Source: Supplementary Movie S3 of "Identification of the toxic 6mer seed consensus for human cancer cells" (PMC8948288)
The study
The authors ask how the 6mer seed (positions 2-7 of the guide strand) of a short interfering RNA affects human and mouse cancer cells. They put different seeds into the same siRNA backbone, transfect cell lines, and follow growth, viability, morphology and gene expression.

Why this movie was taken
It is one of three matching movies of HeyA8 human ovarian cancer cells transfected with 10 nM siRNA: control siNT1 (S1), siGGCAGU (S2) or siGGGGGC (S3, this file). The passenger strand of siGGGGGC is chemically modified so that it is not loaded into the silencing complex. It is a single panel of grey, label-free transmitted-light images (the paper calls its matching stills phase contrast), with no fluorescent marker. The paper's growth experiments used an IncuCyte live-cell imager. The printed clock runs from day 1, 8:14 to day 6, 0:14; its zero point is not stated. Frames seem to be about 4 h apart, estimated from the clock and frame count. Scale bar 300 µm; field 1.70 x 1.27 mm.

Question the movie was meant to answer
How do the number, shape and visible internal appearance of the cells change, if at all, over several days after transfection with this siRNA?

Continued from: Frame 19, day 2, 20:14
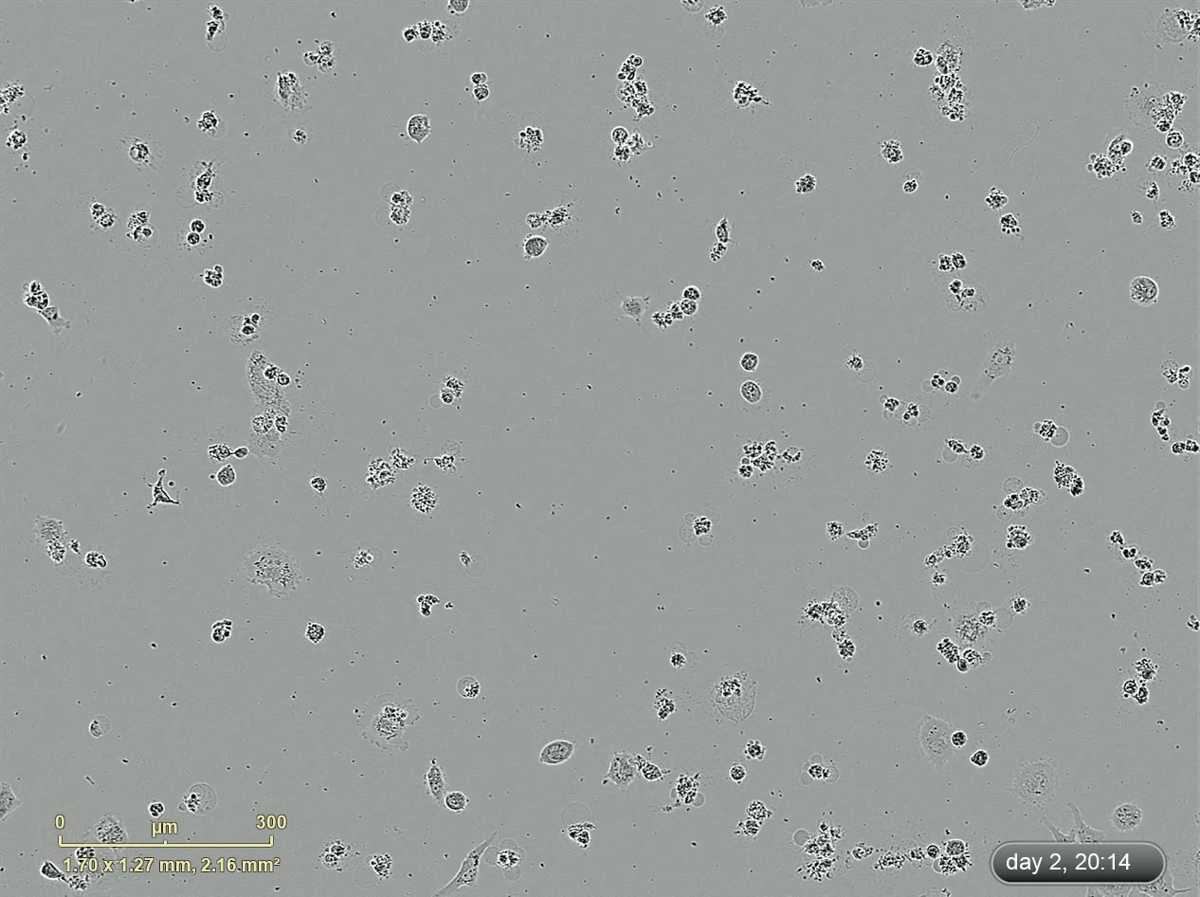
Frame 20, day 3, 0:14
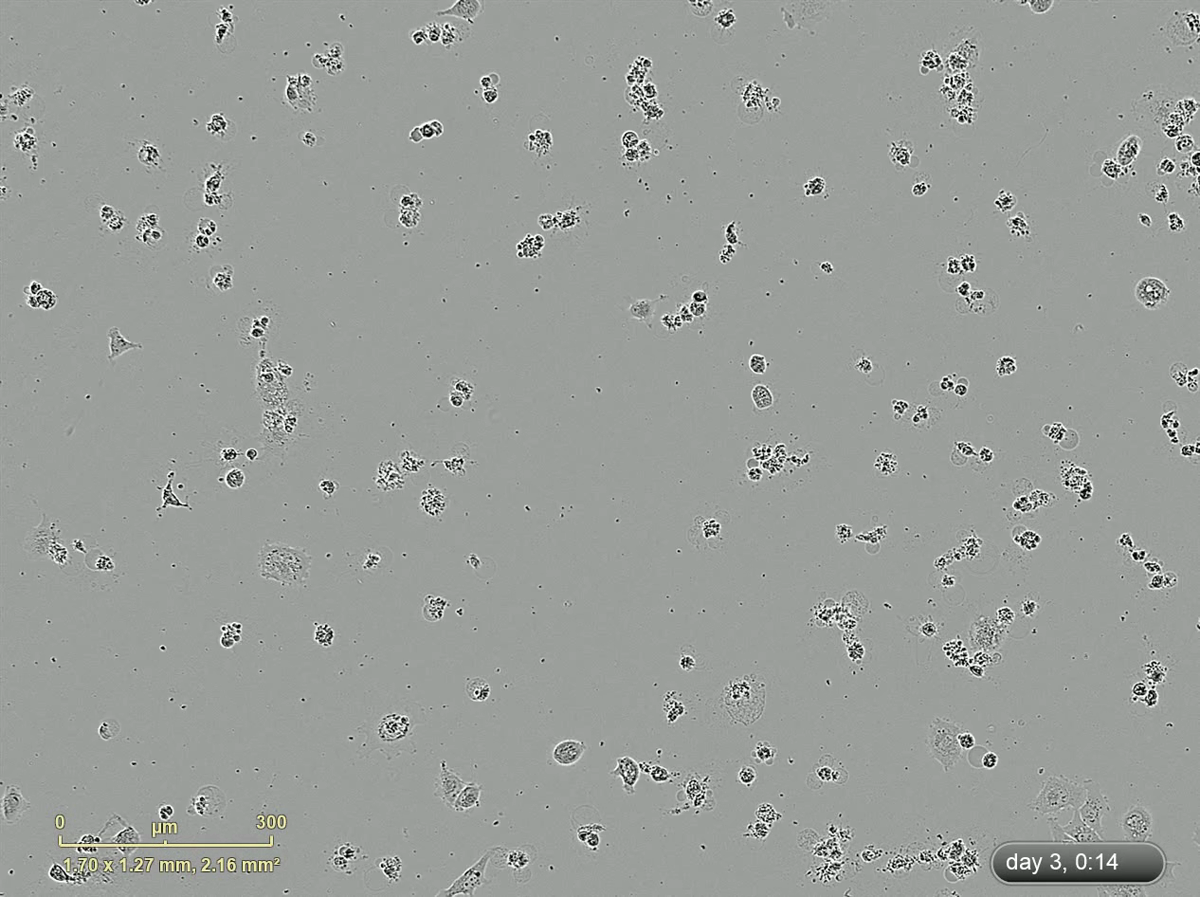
Death is still removing cells, but a small attached minority is now visibly active. A faint, elongated flat cell has collapsed into a compact knobbly cluster, and a broad granular cell touching debris has contracted too. Two smooth, round cells have broken into bodies without visible daughters, while others remain round; one large sphere now contains a bright vacuole-like inclusion.

Rounding is not always terminal, however. A round cell beside an elongated one has probably reattached, since the pair is now flat and angular. A flat cell that abutted a corpse cluster has gone from it, and a similar cell now sits about 90 µm away. If they are the same cell, it crawled at roughly 20 µm/h, which requires working actin and adhesion turnover. In one corner group, star-shaped and thin cells have broadened. Division there cannot be excluded, but none is resolved.

New or larger pale balloons beside several corpses suggest continuing secondary necrosis. These active survivors may have received less siRNA or tolerate its effects better.

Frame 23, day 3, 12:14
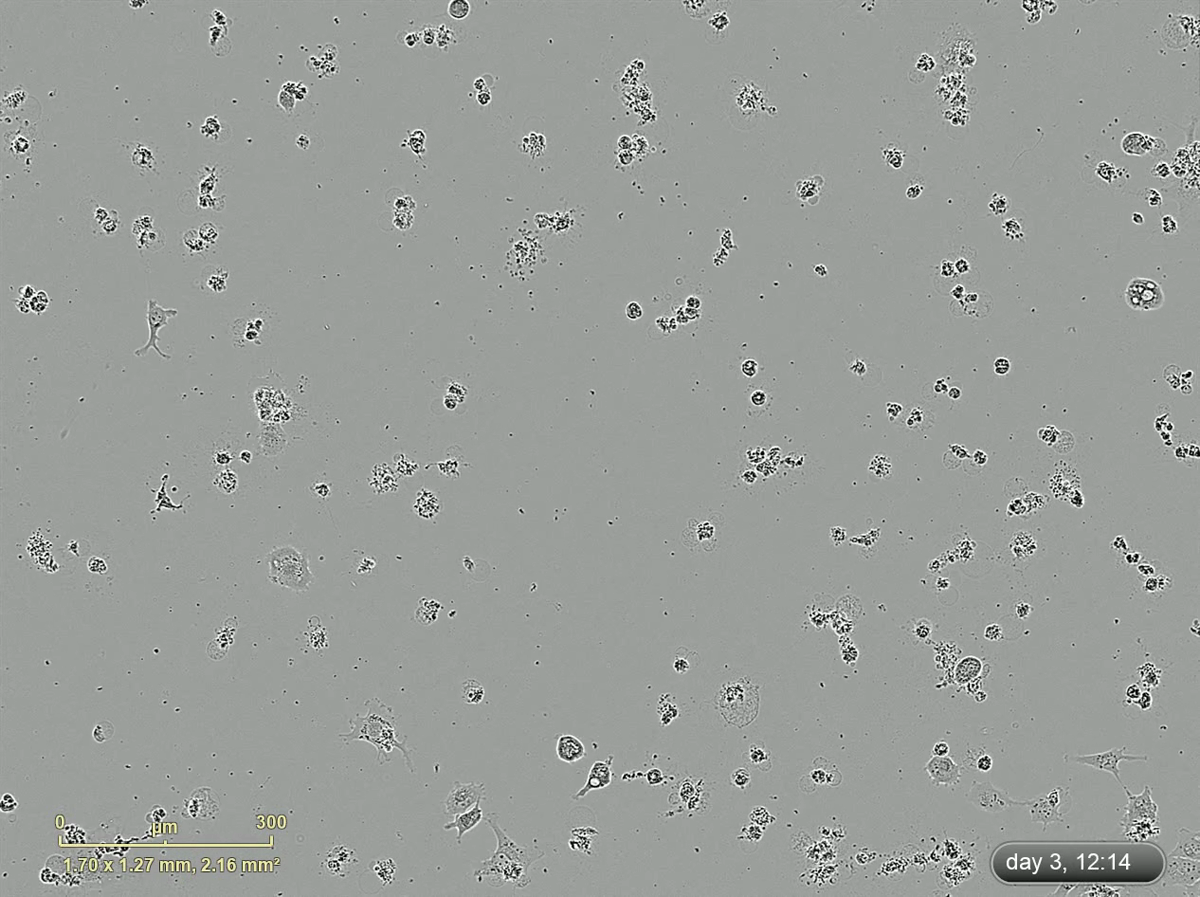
The population is separating into ongoing losses and a small group of vigorously spreading survivors. Most strikingly, a survivor bearing corpse fragments, which 12 h ago was a dense centre on a very thin, faint skirt, has opened into a star and then a broad sheet with a long process. It was never fully rounded: it stayed anchored by that thin lamella and kept its debris as it spread, so the debris probably sticks to it. Loosely grouped flat cells near one corner have elongated and dispersed, and another migrant has wandered and grown forked processes, so actin and adhesion turnover still work. Division remains possible in that corner but is not resolved.

Other cells are failing. A faint flat cell has condensed into a compact body, an oval cell has shrunk to a small dense one, and another flat cell has rounded up. The large sphere has swollen from about 53 to 59 µm across and progressed from one bright inclusion to several, while its outline stays intact. These are probably fluid-filled vacuoles, from endosomal swelling or macropinocytosis, rather than apoptotic fragmentation. Several corpse clusters have loosened into scattered granules, consistent with late disintegration.

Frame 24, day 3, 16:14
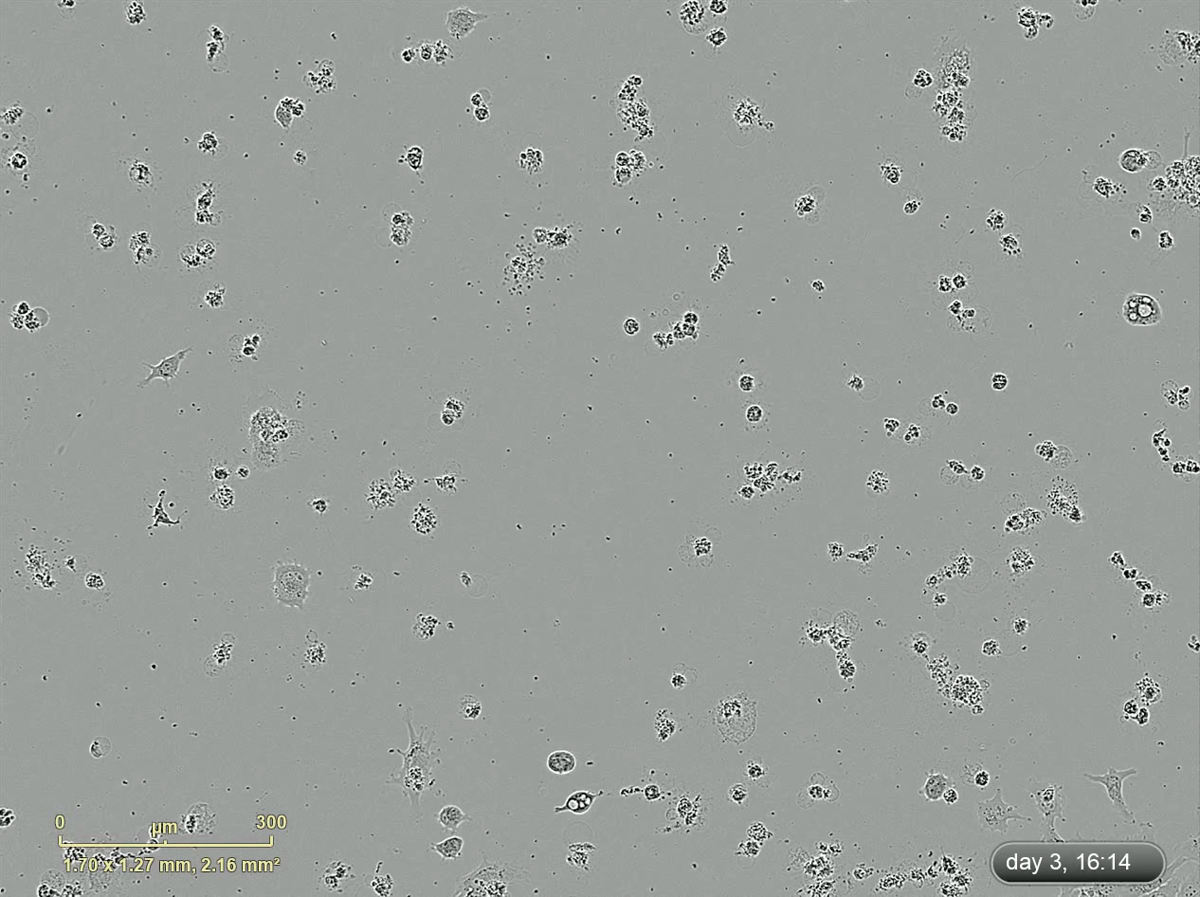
Rounding remains a branch point: one cell recovers from it while another breaks up. A smooth sphere near one edge, free of debris, has flattened within 4 h into a spiky-edged cell with a tail. This supports the earlier inference that rounded cells can rebuild adhesions and protrusions. In contrast, the smooth oval cell among refractile bodies has become a coarse cluster without visible daughters, probably through apoptotic blebbing.

The vacuole-filled sphere stays intact, but its inclusions now look fewer and larger, consistent with vesicle fusion or continued swelling. A tapered cell nearer the survivors also shows enlarged, bright vacuoles, so this state is not unique.

Survivors remain motile: the large sheet has elongated and repositioned its long process, a forked migrant has drawn in its arms, and two corner cells have lost their thin connecting bridge. That bridge could have been late cytokinesis or simple contact. One older corpse has gained a pale balloon, and another cluster has scattered.

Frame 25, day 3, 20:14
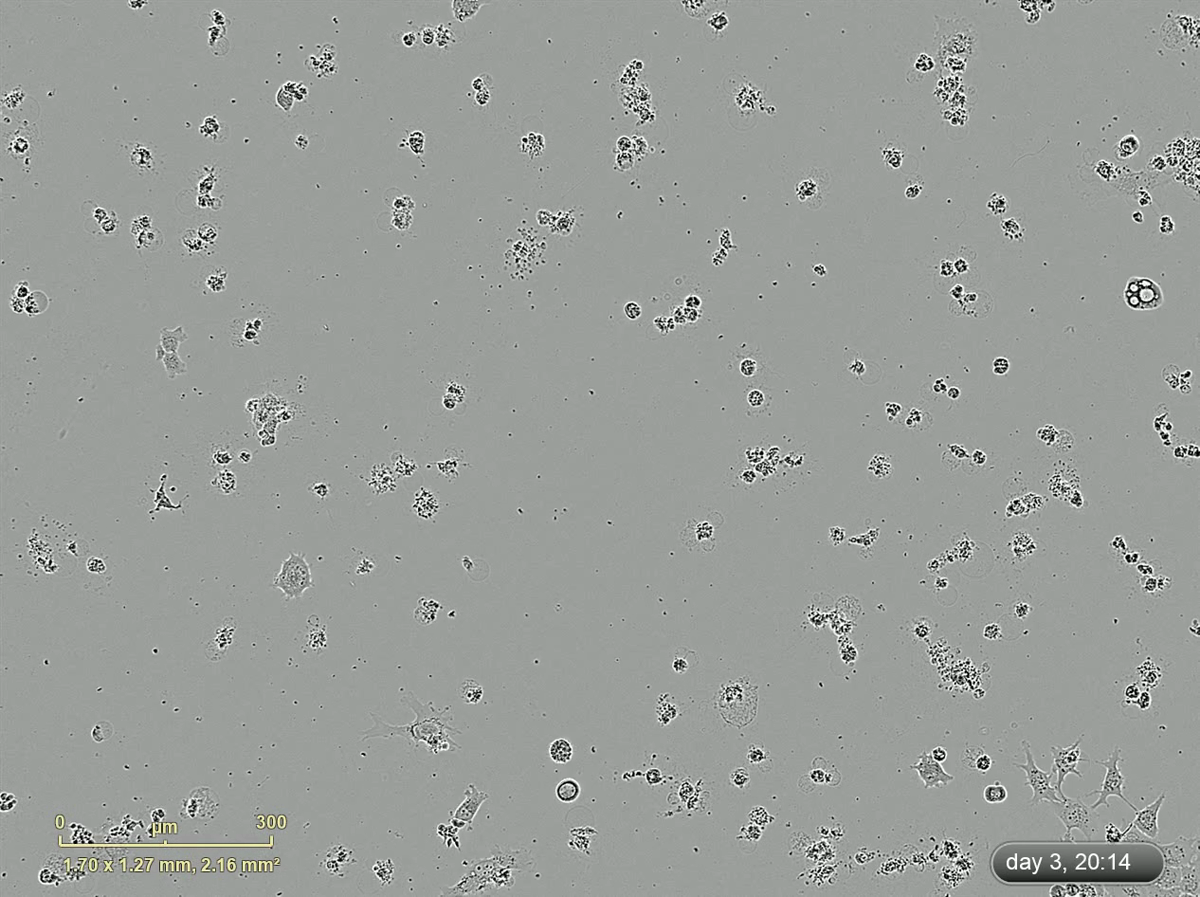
The balance may be starting to shift, because survivors now replace themselves. In the corner group a flat cell has rounded and is slightly furrowed, with two dense masses drawn to opposite sides of a clear middle, which fits anaphase or early cytokinesis. A spindle-like cell in the sparse region has become two flat cells joined end to end, with a small third piece at their junction. Division is the likeliest cause, since mitosis and re-spreading fit within 4 h, although a migrant could have joined it. The corner group has also gained several star-shaped cells, through division, immigration from outside the field, or both. These cells may have received little siRNA or diluted it, but that cannot be seen here.

Other cells are still failing. Of two small neighbours, one has elongated and spread while the other has probably broken into bodies. The tapered, vacuolated cell has withdrawn its ends into a smooth sphere around one huge vacuole, while the large sphere keeps its outline around bigger, sharper vacuoles, supporting continued swelling or fusion. A pale balloon beside a round cell has vanished, probably by rupture or detachment, and a thin cell now spreads among nearby corpses.

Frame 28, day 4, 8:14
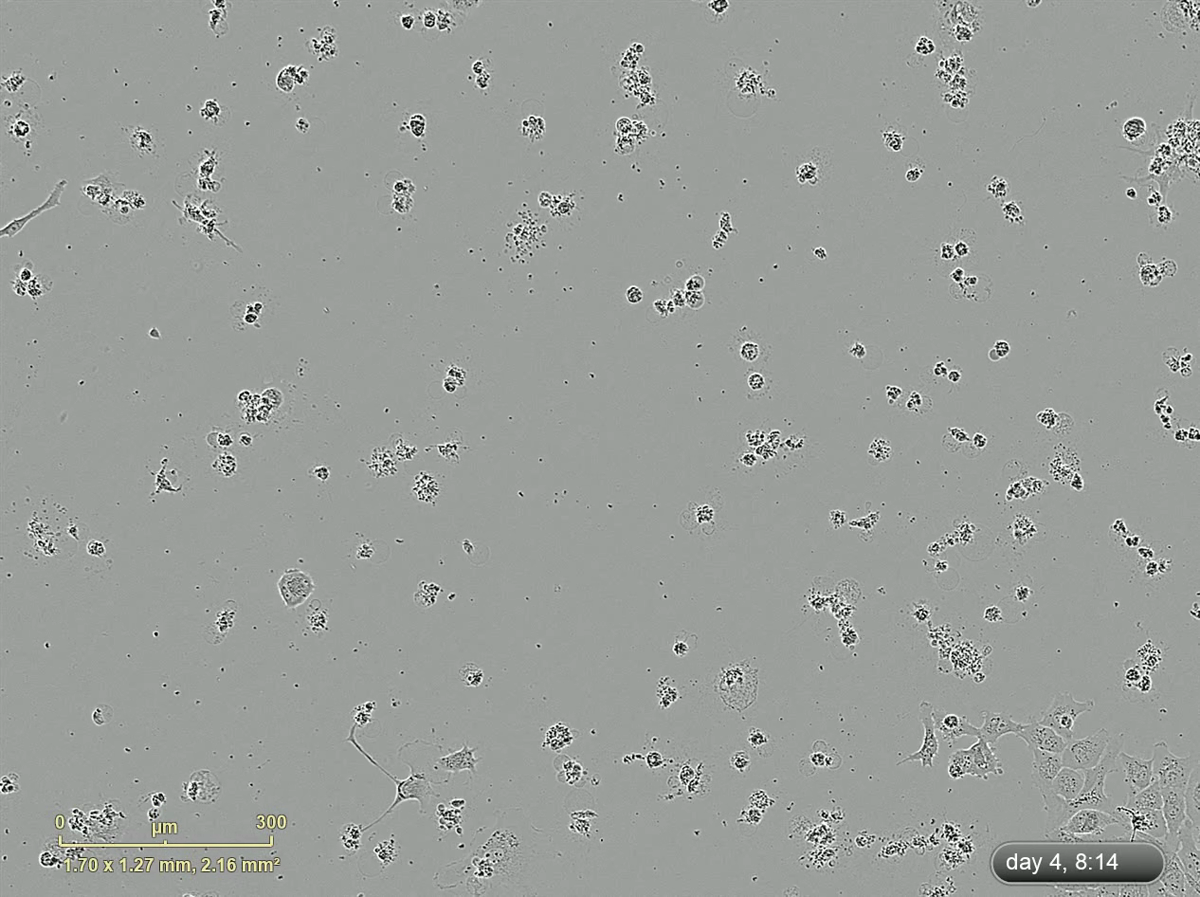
Net growth has resumed locally: the corner survivors have gone from scattered stars to a nearly continuous sheet of roughly twenty flat, polygonal cells. Division contributes. The furrowed round cell beside the group was replaced within 4 h by flat cells, as expected if it completed cytokinesis. Immigration from outside the field probably adds more. The colony may descend from cells that took up little siRNA, diluted it or tolerate its effects, but the movie cannot distinguish these.

The end-to-end pair stretched, parted and crawled at roughly 20 µm/h to neighbouring corpse clusters, over which both now spread. The elongated cell at the field edge is a third cell: it appeared there while both partners could still be seen, so it probably migrated in from outside.

Both vacuolated cells died: the large sphere collapsed into granular remains and pale balloons within the first 4 h, and the one with a single huge vacuole broke into coarse bodies within 8 h. A smooth sphere beside it also became a granular cluster, and the spiky flat cell has contracted into a smooth-edged disc without dividing. Most corpses changed little, as few vulnerable cells remain outside the colony.

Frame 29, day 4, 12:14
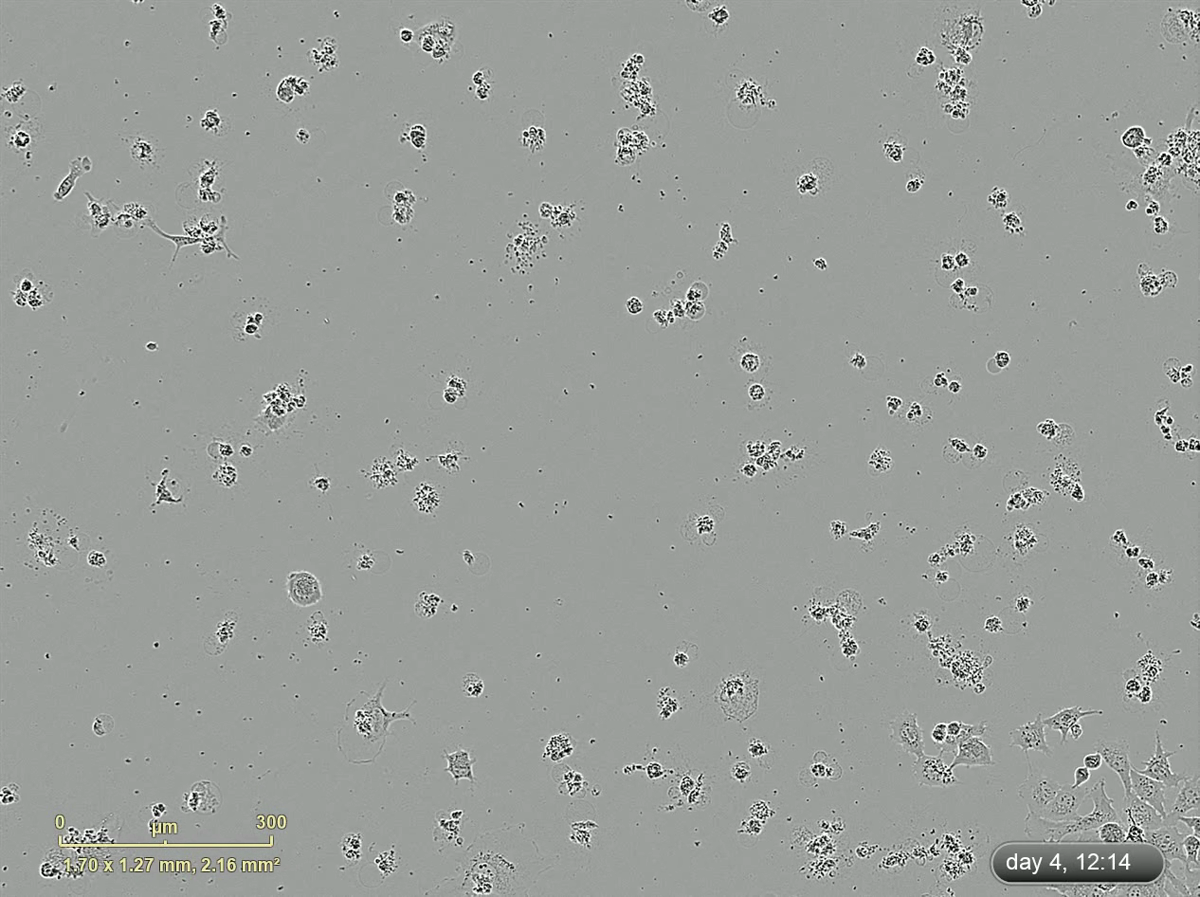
The surviving colony has loosened rather than closed up. Over 4 h its nearly continuous sheet has opened gaps, and its edge has broken into small groups of star-shaped and polygonal cells. Cells moving apart probably explains this, since HeyA8 contacts seem weak and no mass breakup into bodies accompanies it. Flat cell number has not clearly risen, so last interval's gain was not a steady expansion.

Division is still plausible: two small, smooth rounded cells, one teardrop-shaped, now sit touching in a new gap. They could be daughters before re-spreading or two detaching cells; whether they flatten will tell.

Survivors elsewhere keep crawling. The cell with long processes has withdrawn them and spread a broad lamella around a corpse cluster it used to touch; engulfment is unproven. The edge spindle has shortened and moved roughly 75 µm inward, and a cell now stretches long arms among debris. In contrast, the smooth-edged disc has become rounder without dividing, suggesting continued loss of adhesion. Most corpses barely change.

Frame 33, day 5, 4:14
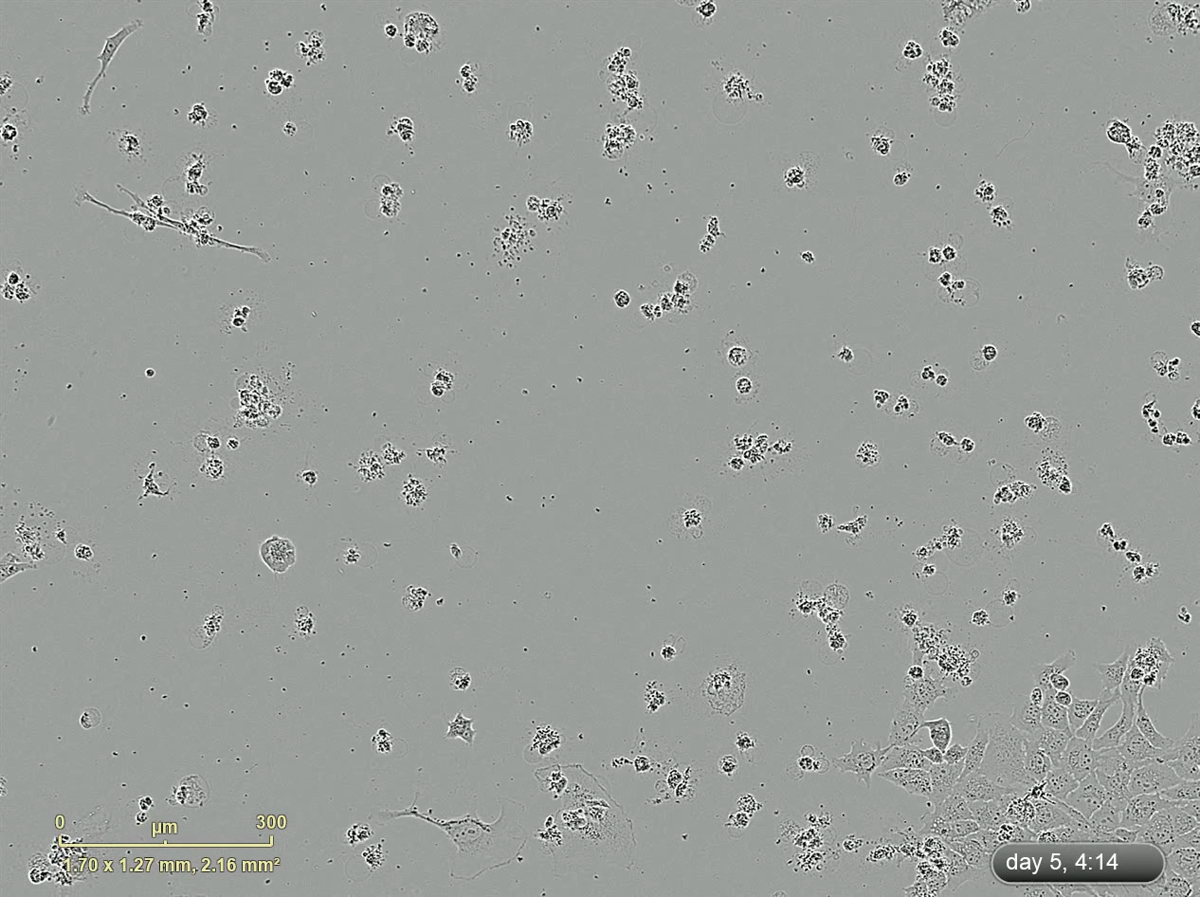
The survivors have re-formed a colony and outgrown it: over 16 h, scattered flat cells have become a broad, nearly continuous sheet of several dozen. The touching pair of small round cells was gone within 4 h, with flat cells in their place, and another contracted pair appeared inside the sheet and was likewise replaced. Both fit mitosis followed by re-spreading, so proliferation probably drives much of the gain, with immigration from outside the field adding to it. A large rounded cell also flattened again, another reversal of rounding. The sheet advances against old corpses, and some debris has gathered in clumps on it; uptake is unproven.

Outside the colony, the cell near the corpse cluster apparently crawled off and left the cluster behind, arguing against engulfment. The disc became angular, shifted some 50 µm and rounded again, so my suggestion of steady adhesion loss was too strong. The edge spindle migrated and lengthened, while long arms now span about 270 µm among debris. Selection of lightly dosed or tolerant cells remains plausible but unproven.

